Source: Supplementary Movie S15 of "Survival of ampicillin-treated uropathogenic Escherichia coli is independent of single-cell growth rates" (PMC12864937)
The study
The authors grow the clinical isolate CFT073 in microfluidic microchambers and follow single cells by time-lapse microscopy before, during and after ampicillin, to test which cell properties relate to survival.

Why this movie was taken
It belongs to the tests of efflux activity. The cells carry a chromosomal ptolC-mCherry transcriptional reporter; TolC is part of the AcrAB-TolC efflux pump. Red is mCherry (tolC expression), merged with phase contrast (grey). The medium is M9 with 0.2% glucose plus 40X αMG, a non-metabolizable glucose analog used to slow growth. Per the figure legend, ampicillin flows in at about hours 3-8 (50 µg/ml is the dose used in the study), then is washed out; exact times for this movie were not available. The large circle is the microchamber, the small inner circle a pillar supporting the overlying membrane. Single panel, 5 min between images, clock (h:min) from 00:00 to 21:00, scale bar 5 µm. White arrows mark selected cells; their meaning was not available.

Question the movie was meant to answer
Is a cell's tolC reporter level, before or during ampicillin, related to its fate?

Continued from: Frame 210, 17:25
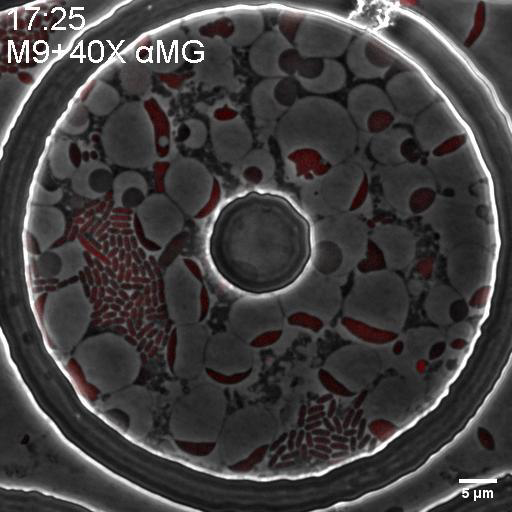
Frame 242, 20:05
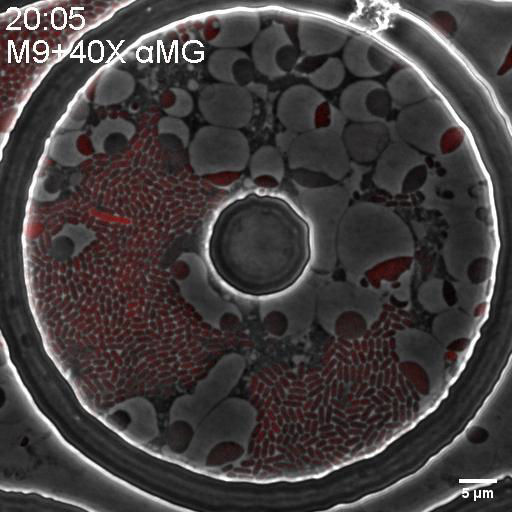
The recovered lineages are now converting isolated survival into repopulation. The first colony expands about fivefold to several hundred rods and the second about fourfold to roughly 200, doubling every 70-80 min, a little slower than before. Most cells stay short, so elongation and septation remain coordinated. The group outside the chamber also expands. In the debris opposite the first colony, the few rods descended from bodies shed by a swollen cell multiply visibly, so this is a third lineage inside the chamber and probably one that regained rod shape after losing it. The second shedding cell empties at about 19:15, leaving its small bodies behind.

Failing fragile cells open territory for the colonies: one large envelope beside the first colony disappears between 18:35 and 18:45, and a long, strongly *tolC*-mCherry-positive cell with its envelope between 18:45 and 18:55. Rods then fill these spaces. Elsewhere, several lens-shaped cytoplasms round up and dim, probably as pressure or membrane attachment changes and contents leak.

Both colonies' *tolC*-mCherry rises by more than half through about two doublings, so synthesis outpaces dilution, although crowding may add blur. One bright, roughly 5 µm rod inside the first colony barely lengthens and never divides, so reduced dilution may explain its signal. High reporter again accompanies both loss and growth arrest.

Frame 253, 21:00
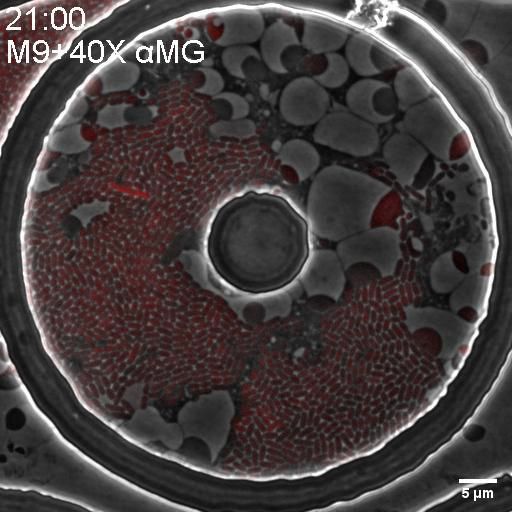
The recovered lineages keep repopulating while the fragile cells holding territory fail. By the end, the first colony curves around the pillar and nearly meets the second across a narrow debris zone. The second threads a column of rods between envelopes, and the third lineage in the opposite debris multiplies further. Nearby, one of the small bodies left by the second swollen cell has become a short, labelled rod, suggesting that shed bodies can sometimes resume rod growth.

Envelope losses release packing pressure abruptly. The large pale envelope touching the pillar vanishes between 20:15 and 20:25, and its huge neighbour shifts into the space, its strongly *tolC*-mCherry-positive cytoplasm swinging toward the debris yet staying intact. The finger-like envelope near the second colony disappears by 20:50. By 21:00 a far-wall envelope is debris, and a bright crescent cell beside the first colony has apparently gone, with rods in its place.

The bright 5 µm rod remains undivided, while the moderately labelled rods around it proliferate. Here, high reporter neither guarantees recovery nor marks the cells regrowing. The two founders followed to before the drug began with middling and low signal and then diverged; two traced founders are too few to exclude a weaker relationship.

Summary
*E. coli* survives only while its peptidoglycan wall contains turgor. Ampicillin blocks wall crosslinking, so cells that continue to grow and cut their wall weaken it. From 00:00 to 03:10 the αMG-restrained population grew, doubling about every 1.5 h, while *tolC*-mCherry fell through dilution, bleaching and perhaps lower transcription. Ampicillin was labelled from 03:15. Cells first elongated, probably without dividing normally. Ghosts appeared from about 04:25, and by 05:20 most cells bulged. By 07:30 most were wall-damaged bodies, probably enclosed in ballooned outer membranes, and reporter signal had risen; a few stayed narrow rods. Cells then lysed individually.

Drug-free medium, labelled by 08:20, did not rescue most cells: they continued to lyse, leak or swell for over 12 h. Two rods that had kept their shape founded colonies, dividing by about 10:20 and 12:30. A third lineage arose later from small bodies that a swollen cell appeared to shed. By 21:00 recovered rods filled much of the chamber, replacing failed envelopes.

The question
The movie shows no consistent relation between *tolC* reporter level and fate. Two founders can be followed back to arrowed cells that grew and divided before the drug. At 03:20 one was near the population median and the other among the dimmest tenth. During and after exposure they diverged: at 09:25 the first was in the lowest quarter, the second among the brightest few percent. An equally bright rod kept its shape, began to constrict and then emptied at 10:45, and many strongly labelled cells lysed or never regrew. High signal before or during ampicillin was therefore neither necessary nor sufficient. Two traced founders, wall optics and shape effects on brightness leave a weak relationship possible. The colonies' later signal reflects new synthesis, and the reporter does not measure pump activity.

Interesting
1. Cytoplasm persists as lenses or crescents inside envelopes that widen to about 10 µm (07:40-21:00). This could mean that the outer membrane bears load while the periplasm expands, perhaps aided by αMG's osmolarity; in other work osmotic support delays but does not prevent lysis (PMC8372035). I am fairly confident of the swelling, less so of the compartments. Label the outer membrane and periplasm, and vary osmolarity using a non-metabolizable osmolyte.

2. Recovery seems to take two routes. Two founders never lost rod shape; a swollen cell instead extended a rod-width outgrowth (about 12:15-14:00) and shed bodies that multiplied after it burst. *E. coli* spheroplasts can regain rods by such protrusions (PMC10602287). Confidence is high for the rods, moderate for the outgrowth, since a hidden small rod cannot be excluded. Track many lineages with fluorescent D-amino acids and a membrane label.

3. The second founder's reporter rose roughly sevenfold or more during ampicillin (03:20-07:30) while it stayed a narrow rod, against about threefold for the typical cell, then fell about fourfold before it divided. This could be strong stress induction followed by shut-off, with bleaching, turnover or leakage. Confidence is good in the change, low in the cause. Compare with a constitutive mCherry strain and an independent pump-activity assay.

